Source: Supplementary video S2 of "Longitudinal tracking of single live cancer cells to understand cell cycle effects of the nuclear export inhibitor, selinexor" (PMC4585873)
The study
The authors follow single human HT1080 fibrosarcoma cells by long time-lapse microscopy, using fluorescent cell cycle indicators (FUCCI), to see how drugs affect cell cycle progression and cell fate.

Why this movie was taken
It belongs to the tests of the FUCCI reporters with well-characterised drugs, done before selinexor was studied. The cells are in 8 µM PD0332991, a Cdk4/6 inhibitor; there is no selinexor. The representative cell is in the centre of the field and was in late G2-phase or early mitosis (green) when treated. Single panel: phase-contrast (grey) overlaid with two fluorescent probes. Red (mKO2-hCdt1) marks G1-phase; green (mAG-hGeminin) marks S-, G2-phase and mitosis until it is degraded at anaphase; red and green together (yellow to orange) mark early S-phase. One frame every 10 min; the printed clock runs from 0 h to 55 h. No scale bar is visible in the frames shown.

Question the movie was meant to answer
How do the cell's behaviour and FUCCI colours change over time in the presence of this inhibitor?

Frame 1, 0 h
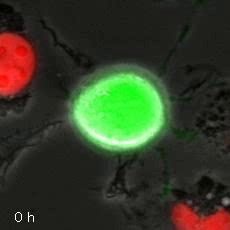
The central HT1080 cell is in mitosis at the moment Cdk4/6 is inhibited. It has rounded up, leaving thin retraction fibres attached where it was spread, and mAG-hGeminin fills almost the whole cell body, as expected once the nuclear envelope has broken down and released the nuclear reporter. The strong signal means APC/C has not yet destroyed geminin, so the cell is before anaphase, probably in prometaphase or metaphase; chromosomes are unlabelled, so the exact stage can't be read.

The two reporters follow opposing ubiquitin ligases. SCF-Skp2 removes the Cdt1 fragment during S and G2, while APC/C removes the geminin fragment from anaphase through G1. The flat neighbours show the other state: mKO2-hCdt1 is confined to their nuclei, with nucleoli dark in one, marking them as G1 cells.

In other work, cyclin D-Cdk4/6 phosphorylates Rb in G1, freeing E2F to switch on S-phase genes. PD0332991 blocks that step, but mitosis runs on Cdk1, so this cell should still be able to divide. The test is what its daughters do: if Rb stays active, they should lose geminin, accumulate Cdt1 and remain in G1, unless they escape the block.

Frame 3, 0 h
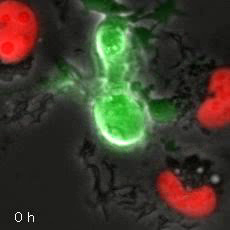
The central cell is probably leaving mitosis and dividing. Over about 20 minutes it has gone from one rounded body, briefly drawn to a point on one side, to two lobes joined by a broad cytoplasmic neck. This fits anaphase elongation followed by furrowing, in which RhoA-driven actomyosin usually constricts the equator. The daughters have not visibly separated, and the lobes look unequal, so I can't exclude an uneven respreading without division.

mAG-hGeminin stays strong until the cell elongates, then dims in both lobes within about 10 minutes. That is what APC/C-driven destruction at anaphase would produce, although a thinning cell also gives less signal. Geminin is still spread through the cytoplasm and no mKO2-hCdt1 is visible, so neither lobe has reached a G1 state. Thin, geminin-containing protrusions extend from the cell, suggesting that adhesion is already being rebuilt.

The progress so far fits mitosis not needing Cdk4/6. The neighbours remain Cdt1-positive.

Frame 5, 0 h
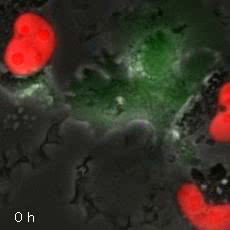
The central cell is flattening back onto the substrate as it leaves mitosis. Within about 10 minutes the two rounded lobes and their neck become a broad, ruffled sheet that still narrows at a waist between an upper mass and a wider lower part, and it is thinner still 10 minutes later. This probably reflects falling Cdk1 activity, which lets focal adhesions re-form and Rac/Arp2/3-driven actin push the edge outward.

mAG-hGeminin summed over the visible cell falls by more than a third over the same 20 minutes. Spreading dims the signal at each point but should not lower the total, so APC/C-driven destruction is probably the main cause, although a little of the cell lies out of view. The remaining signal is strongest in one rounded area beside granular cytoplasm, perhaps a re-forming nucleus importing leftover reporter, or simply the thickest part of the cell. There is still no mKO2-hCdt1, which usually takes longer to accumulate after mitosis.

Division remains the likeliest reading, because the waist lies where the two lobes had joined. I see no clear boundary between two daughters yet and only one nucleus-like area, so failed cytokinesis isn't excluded.

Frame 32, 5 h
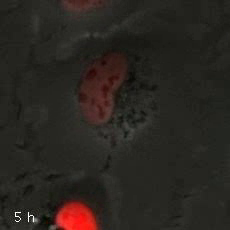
The central cell has divided, and both daughters have entered G1. By 1 h two nuclei lie on either side of a bright cell boundary. The sisters then move apart, and the lower one stays in view.

Their reporters switch in sequence. Geminin is almost gone by 1 h, leaving a faint mixed nuclear signal, then mKO2-hCdt1 builds up slowly in both nuclei through 5 h. APC/C-Cdh1 probably keeps geminin low and also restrains Skp2, so Cdt1 accumulates as fast as it is made and its fluorophore matures. The nuclei have rebuilt import and nucleoli, seen as several Cdt1-poor spots. The lower daughter is well spread, its nucleus now kidney-shaped around granular cytoplasm, probably the centrosome and Golgi region.

Not every neighbour is in G1. From about 2 to 4.5 h a flat cell with both reporters in its nucleus passes the edge of view, so it was probably in S or G2 when Cdk4/6 was inhibited. Its Cdt1-to-geminin ratio rises from about 0.45 to 0.7, the reverse of normal S-phase entry. Another cell of this study under the same drug goes from geminin back to Cdt1 without dividing, and this neighbour may be starting that, but only its edge is visible late on.

Mitosis therefore finished with Cdk4/6 inhibited, but five hours is too early to tell G1 arrest from ordinary G1.

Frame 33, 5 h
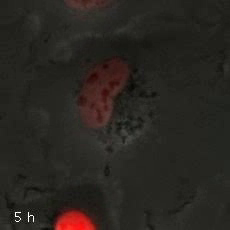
The daughter stays in early G1 with no reporter transition. Within a single 10-minute step, its nucleus keeps the same kidney shape and nearly the same pattern of Cdt1-poor nucleoli. mKO2-hCdt1 is no clearly brighter and geminin remains undetectable. This fits APC/C-Cdh1 still holding geminin down, while Cdt1 builds over hours rather than minutes. It doesn't yet test the drug, since an untreated G1 cell could look the same.

The cytoplasm is more mobile than the nucleus. The dark granules in the nuclear hollow regroup while the nucleoli hold their places, probably because vesicles, lysosomes or lipid droplets are moved along microtubules by dynein and kinesin. The granules are unlabelled, so their identity is a guess. The strongly Cdt1-positive neighbour shifts slightly away, and the thin cell edges are remodelled, so a G1 state under Cdk4/6 inhibition doesn't stop actin-based motility here.

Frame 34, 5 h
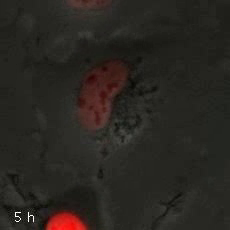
The daughter is still in early G1, with no reporter transition in this short step. Its nucleus keeps its kidney shape and the same arrangement of Cdt1-poor nucleoli, and no geminin appears. mKO2-hCdt1 is only slightly brighter, part of a slow climb through these hours as synthesis outruns removal. APC/C-Cdh1 activity probably persists, but this interval still can't distinguish a Cdk4/6 block from ordinary G1.

The cell margins change faster. The bright ridge above the nucleus, toward the upper Cdt1-positive cell, breaks down to a small patch, as if a ruffle has flattened or withdrawn. Near the lower, strongly Cdt1-positive neighbour, a dark arched fold is replaced by a kinked diagonal line, and a branched dark line on the other side becomes sharper. These are probably thin lamellae or retraction fibres being rebuilt by actin polymerisation and myosin pulling, though I can't assign each edge to a particular cell. The granules beside the nucleus again rearrange only locally, remaining clustered in its hollow.

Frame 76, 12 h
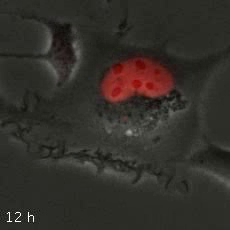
The daughter is still in G1 and is accumulating mKO2-hCdt1. Its mean nuclear signal rises about 2.6-fold from 5 to 12 h, with no geminin or early-S mixture of the two reporters. Cdt1 synthesis therefore still outpaces its removal, consistent with low SCF-Skp2 activity and Cdh1-bound APC/C continuing to clear geminin. In the study's untreated HT1080 movie, a daughter's geminin begins to rise between 5 and 6 h after division, so at 12 h this G1 is already about twice as long. That favours a Cdk4/6 block that keeps Rb active, although one control cell can't rule out natural variation.

The nucleoli mature by fusing. Small, irregular Cdt1-poor patches give way to about six larger, rounder ones. In the lower lobe, two neighbouring patches touch by about 9 h, form a dumbbell by 10 h and become a single oval by 11–12 h. This fits liquid-like coalescence, which takes hours in other human cells (PMC6879204).

A ruffled margin gathers along one flank from about 10 h. Between 11 and 12 h the nucleus turns about 50° clockwise, so that its hollow and granules face this margin. The ruffles are probably a Rac/Arp2/3-driven leading edge, with microtubules and dynein bringing the centrosome region and nucleus round afterwards. The cell remains motile without advancing its cycle. A dark, spindly neighbour with almost no reporter signal also touches it from 8 h.

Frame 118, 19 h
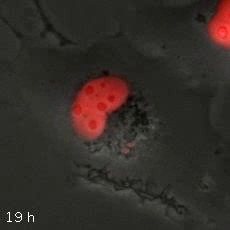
The daughter is now about 18 hours into G1, three times the 5–6 h of the study's untreated HT1080 cell, which makes a Cdk4/6 block much more likely. Total nuclear mKO2-hCdt1 rises by about a quarter until 17 h and then holds, as synthesis comes closer to balancing loss; the nucleus looks briefly brighter around 15–17 h partly because it is narrower while the cell body is drawn in. Geminin stays absent. About six nucleoli persist, and the oval one rounds up by about 18 h, completing its fusion.

The cell keeps crawling and repeatedly changes direction. At 13–14 h ruffles build beside the dark, spindly neighbour, whose tip then presses against the end of the nucleus from about 14.5 to 15 h. The nucleus swings about 55° clockwise in that hour and swings back by 16 h as the neighbour withdraws, leaving a stretched tether. Direct pushing could therefore explain this swing as well as dynein and microtubules. Ruffling meanwhile moves to the far flank, away from the contact, as contact inhibition of locomotion would produce. Between 17 and 18 h the hollow turns the other way by about 60°, with no such contact.

Pale vesicles lie between ruffles and granules from 13 to 17 h, perhaps macropinosomes formed from folded membrane. Small spots in the Cdt1 channel among the granules become clearer by 19 h, possibly lysosomes with autofluorescence or undegraded mKO2.

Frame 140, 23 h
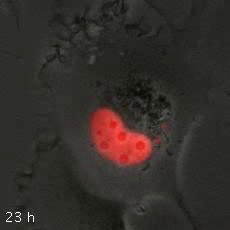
The daughter remains in G1, now about 22 hours after division, and the strengthening Cdk4/6-block reading still holds. mKO2-hCdt1 edges up by roughly a tenth overall, geminin doesn't appear, and the same half-dozen nucleoli persist. A neighbour passing at 22 h is also Cdt1-positive.

What changes is polarity. Around 20 h a large ruffled margin appears on a new flank while the old one breaks into fragments, and ruffling then travels round to the opposite side of the cell by 22 h. The nuclear hollow and its granules barely respond until after 21 h, then swing roughly a quarter turn toward the new front. Actin therefore seems to set direction first, with microtubules and dynein probably reorienting the centrosome region and nucleus afterwards. The nucleoli keep their arrangement, so the nucleus turns as a unit.

Pale vesicles appear behind the active ruffles as the front shifts, supporting macropinosomes. The spots in the Cdt1 channel travel with the granules, which fits long-lived lysosomes.

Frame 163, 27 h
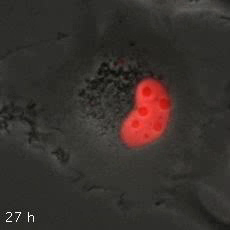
The daughter holds in G1, now about 26 hours after division. mKO2-hCdt1 keeps creeping up by roughly a tenth and geminin remains absent, so APC/C-Cdh1 and active Rb probably still bar S-phase entry under Cdk4/6 inhibition.

Its polarity resets again. Ruffles first occupy several margins, lie on opposite flanks around 25 h, and then favour one side through 27 h. The nucleus and its granule-filled hollow turn steadily through roughly a quarter turn or more to face that side. Six nucleoli keep their arrangement throughout, so the nucleus again turns as a unit, probably through dynein and microtubule coupling. Because the turn begins while ruffling is still divided, my "actin first" order is less certain here; front and centrosome region may reinforce each other.

A Cdt1-positive neighbour passes close by from 24 to 26 h, and ruffling on the facing side fades. Contact inhibition of locomotion, usually through local Rac suppression, may have helped choose the new front, though the timing alone can't prove it.

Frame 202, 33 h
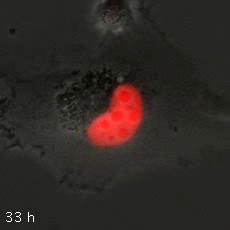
The daughter remains in G1, now about 32 hours after division, with no geminin and so no visible escape from the Cdk4/6 block. mKO2-hCdt1 goes on rising by several per cent, so synthesis still slightly exceeds loss. Nucleoli stand out less in the Cdt1 channel, partly because the brightest parts of the nucleus now saturate the display.

Polarity is steadier. Ruffling persists mainly along the left and lower margins, while the nucleus turns only modestly, first one way and then back, and keeps its six-nucleolus pattern. From about 31 h it bends slightly more around its granules, perhaps because microtubules or perinuclear actin press on a compliant envelope. The spots in the Cdt1 channel are lost from view after 30 h, weakening my long-lived lysosome reading unless they left focus.

A small, dark, granular cell enters by 28 h and passes along the upper side. By 32–33 h the daughter's thin margin seems drawn toward it, suggesting adhesion, but cell ownership is uncertain. Two rounded cells also appear briefly below: a refractile one without clear reporter near 29 h, and one at 32 h with Cdt1 reporter throughout its body and no geminin. They are gone within 10–20 minutes, so they were probably detached, dying cells drifting by; the second lacks the geminin expected of a mitotic cell. The daughter stays spread.

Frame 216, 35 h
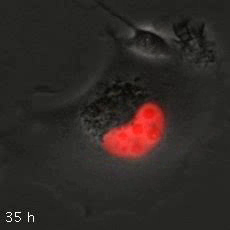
The daughter is shifting its ruffling front to a new flank while remaining in G1, about 34 hours after division. Ruffles at its lower margin first push out into a broad, rounded sheet, then fade after 34 h, while others gather on the upper right edge into a tight fold by 35 h. Rac/Arp2/3 activity has probably moved there. The nucleus turns only slightly clockwise, so its granule-filled hollow doesn't yet face this front, which again favours actin leading and the centrosome region following. A smooth arc beyond the granules may be the daughter's edge withdrawing under tension, or a neighbour's lamella.

The body passing above now looks less like a dying cell: it is spindle-shaped, trails a long process and slides along the daughter's margin. It shows no clear reporter signal and is small, so it may be a non-expressing cell or a cell fragment.

mKO2-hCdt1 stays high without geminin, so the probable Cdk4/6 block holds despite this active remodelling.

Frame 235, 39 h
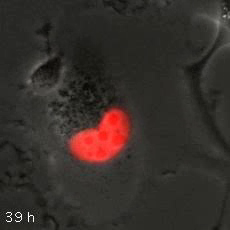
The daughter abandons its newest front without turning toward it, and stays in G1 about 38 hours after division. The tight ruffle on its upper right flank reaches back toward the granules at 36 h, then thins to scattered folds by 37 h and is largely gone by 38 h. The nucleus barely rotates and keeps its nucleolar pattern, so my expectation that the centrosome region would follow this actin front isn't borne out; perhaps a front must last longer to reorient it.

Concave margins appear below the nucleus around 36–37 h, as if myosin tension draws the edge inward between adhesions, then fade. The granules later spread away from the nucleus, whose notch deepens by 39 h.

The small spindle-shaped body slides around the granular side, shortening its long process and becoming rounder. Its persistent contact suggests adhesion to the daughter, or crawling over it.

mKO2-hCdt1 remains high without detectable geminin, so even this long G1 shows no escape from probable Cdk4/6 arrest.

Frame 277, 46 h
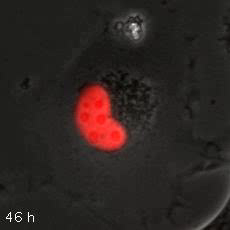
The daughter reorients again while staying in G1, about 45 hours after division: mKO2-hCdt1 remains high and geminin undetectable, so the probable Cdk4/6 block still holds. Its nucleus turns clockwise by roughly 100°, fastest between 40 and 42 h and then more slowly, carrying its six nucleoli along. The granules gather into a compact, rounded cluster by 41 h and stay in the notch, as expected if dynein draws organelles toward a centrosome that turns with the nucleus.

Ruffles appear at the lower right around 40–41 h and shift to the right side by 42 h, where folds persist. The notch comes to face that way, fitting my guess that a front must last to reorient the cell, although some of these edges may belong to neighbours.

The small neighbouring cell dies. It is still one dark body with protrusions just before 41 h, then breaks into bright, blebbed pieces within a single 10-minute step and remains as a compact remnant. Blebbing and fragmentation suggest apoptosis, but no death marker is present. The daughter beside it stays intact.

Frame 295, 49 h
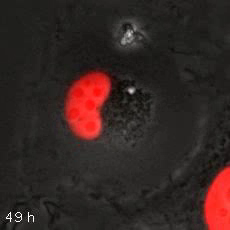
The daughter stays in G1 about 48 hours after division. mKO2-hCdt1 remains high and no geminin appears, so APC/C-Cdh1 is probably still active and Rb still restrains E2F. A neighbour arriving from the lower right after 47 h is also strongly Cdt1-positive, so this state isn't unique to the daughter.

The nucleus turns about 30° clockwise, faster at first, with its nucleoli in the same arrangement. Its notch and granules now face the right flank, where a smooth, curved margin marks the border with the neighbour from 47 h, then becomes patchy. The daughter is broadly spread; in other cells, growth continues during Cdk4/6 arrest and enlarges them, but I can't measure that here.

A bright, refractile spot emerges at the edge of the granule cluster, strengthens after 47 h and then shifts slightly inward. It may be a lipid droplet or dense endolysosome, carried by dynein. Debris taken up from the nearby dead remnant is possible, but I see no engulfment.

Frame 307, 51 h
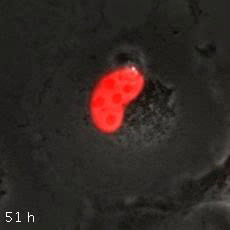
The dead remnant comes to lie against the daughter's nucleus, which stays in G1 about 50 hours after division. The remnant keeps its distance until almost 50 h, then crosses nearly half a nuclear length in about 30 minutes, reaches the nucleus's upper end and overlaps it, while its bright clumps shrink and a dark, rounded area stands out. The daughter may be drawing it in: integrins or other receptors could tie it to retrograde actin flow, which carries attached material inward over the cell surface. The pause and sudden jump would also fit a loose remnant slipping along the cell, or phagocytosis followed by dynein transport, and the overlap can't show whether it lies on or inside the daughter.

The refractile spot among the granules breaks into a smaller clump and disappears within about 40 minutes, so it was probably not a stable lipid droplet, unless it left focus.

The nucleus turns slightly clockwise with its nucleolar pattern intact, and its notch still faces the smooth right margin. mKO2-hCdt1 remains high without geminin, so the probable Cdk4/6 block persists alongside active membrane and cytoskeletal dynamics.

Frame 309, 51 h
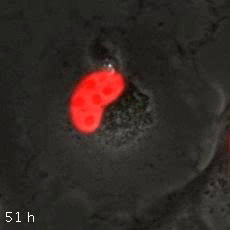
The dead remnant's inward movement stalls. Its bright clumps remain over the upper end of the daughter's nucleus for about 10 minutes, then slip just beyond the nuclear edge while its dark part lengthens away from the cell centre. This small reversal weakens the idea of inward transport by retrograde actin flow. The remnant probably has a loose, shifting attachment to the daughter, though a phagosome moving both ways on microtubules isn't excluded.

The nucleus keeps its orientation, notch and nucleolar arrangement, so the recent clockwise turning has paused. It shifts sideways with the granules and right margin, but a moving field of view would give the same shift, so I can't call this migration. A low, rounded bulge appears on the right margin facing the Cdt1-positive neighbour, probably local actin-driven protrusion.

mKO2-hCdt1 stays high without geminin, with no escape from the probable Cdk4/6 block.

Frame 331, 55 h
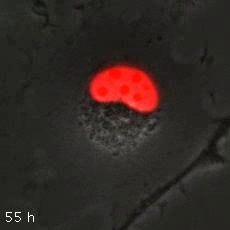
The daughter is still in G1 about 54 hours after division: mKO2-hCdt1 stays high, its nucleus never gains geminin, and it neither divides nor dies. With Cdk4/6 inhibited, this is best explained by active Rb holding off S-phase genes, although reversible quiescence and senescence would look alike here because the drug is never removed.

The nucleus turns clockwise by nearly a quarter turn or slightly less, slowly until about 53 h and fastest in the last hour. Its nucleoli keep their arrangement and the granules spread into a broad cap that turns with the notch, as expected if microtubules and dynein couple them. No strong ruffle appears on the side the notch comes to face, which weakens my idea that a lasting actin front must guide this turning.

The dead remnant separates from the nucleus by 52 h and has left view by 53 h. It was therefore probably loosely attached outside the daughter, making phagocytosis unlikely.

Near 54 h a faint mAG-hGeminin signal fills a ruffled margin at the edge of view, then dims as that margin draws back. It probably belongs to another cell. The S- or G2-phase neighbour seen early on showed the same cytoplasmic glow in its ruffles just before its nucleus came into view, so this may be a second geminin-positive cell.

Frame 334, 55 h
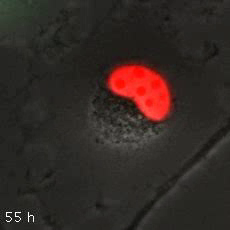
The daughter ends the movie in G1, still turning its nucleus clockwise. The nucleus rotates another 20–25° at a fairly even pace over this half hour, with the six nucleoli keeping their arrangement. It shifts further sideways than the granules do, so it swings partly around the granule-filled hollow rather than spinning on its own centre, while the granule cap draws in slightly. This fits a nucleus tethered by dynein and microtubules to a centrosome among the granules. No strong ruffle forms on the side the notch now faces.

The dark, branched border toward the lower neighbour loses its side spur and becomes smooth, probably as cortical tension straightens the margins.

mKO2-hCdt1 stays high in the daughter, with no geminin. The mAG-hGeminin glow at the edge of view returns and roughly triples, next to ruffles and well away from the daughter's nucleus. It is probably the thin cytoplasm of a geminin-positive cell just outside, which would mean that at least one cell has passed G1 or never returned to it under Cdk4/6 inhibition. Its nucleus isn't seen, so bright debris isn't fully excluded.

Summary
The FUCCI reporters reveal which ubiquitin ligase is active: APC/C clears geminin from anaphase through G1, and SCF-Skp2 clears Cdt1 in S and G2. In other work, cyclin D-Cdk4/6 phosphorylates Rb to release E2F; PD0332991 blocks this, while mitosis runs on Cdk1.

The HT1080 cell is rounded and geminin-positive at 0 h. It divides within the first hour, and geminin is almost gone by 1 h as the daughters respread. Dim mKO2-hCdt1 fills the daughter nucleus at 5 h, rises quickly until about 17 h, then keeps rising slowly, nearly doubling in total by 55 h; display saturation makes that an underestimate. Geminin never returns to the followed daughter, and it neither divides nor dies.

Meanwhile, the daughter remains dynamic. Its ruffles shift flank repeatedly, and its kidney-shaped nucleus turns with the granules in its hollow. A small neighbour touching it dies abruptly at 41 h, and its remnant leaves by 53 h. Sustained Rb activity probably explains the long G1.

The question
A cell treated in mitosis completes that division, switches from geminin to Cdt1, and its followed daughter stays in G1 for about 54 hours while attached and motile. The movie answers the descriptive question clearly for this daughter: 0 h shows geminin, 5 h shows dim Cdt1, and 27, 49 and 55 h show high Cdt1 without geminin.

The study's untreated movie strengthens the causal reading: there a daughter's geminin begins to rise 5–6 h after division. The case is still only partial. That is one control cell, the sister isn't followed, Rb isn't measured, and 8 µM is in a range where off-target effects of this drug have been reported (PMC8922273). The drug isn't removed, so quiescence and senescence can't be separated. Not all neighbours agree: one carries both reporters at 2–4.5 h, and a geminin glow appears at the edge at 54–55 h. Cdt1-positive neighbours need not be post-mitotic G1 cells either, because another treated cell of this study returns from geminin to Cdt1 without dividing.

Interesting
1. The nucleus repeatedly rotates as a unit, its nucleoli keeping their arrangement while the granules stay in its notch. I'm confident of the rotation but unsure of its cause: ruffles sometimes precede it and sometimes don't, and at about 15 h a neighbour pressing on the nucleus coincides with a swing. Labelled centrosomes and actin, with dynein or Arp2/3 inhibition, would test whether the centrosome, the cell front or outside contact steers it.

2. Small, irregular nucleoli at 5 h become about six larger, rounder ones by 12 h and persist. One pair can be followed as it touches at about 9 h, forms a dumbbell, and rounds up by about 18 h, which fits the hours-long coalescence seen in other human cells (PMC6879204). Tagged NPM1, with and without the drug, would show whether prolonged G1 changes how far nucleoli fuse.

3. A geminin glow lies in or beside ruffles at the field edge at 54–55 h, outside the daughter. The early geminin-positive neighbour looked the same before its nucleus came into view, so a geminin-positive cell is likely, though its nucleus isn't seen. In another cell type many cells eventually pass G1 without Cdk4/6 activity (PMC7576148). Wider-field tracking with EdU and phospho-Rb staining would show whether this cell is escaping or never left S or G2.

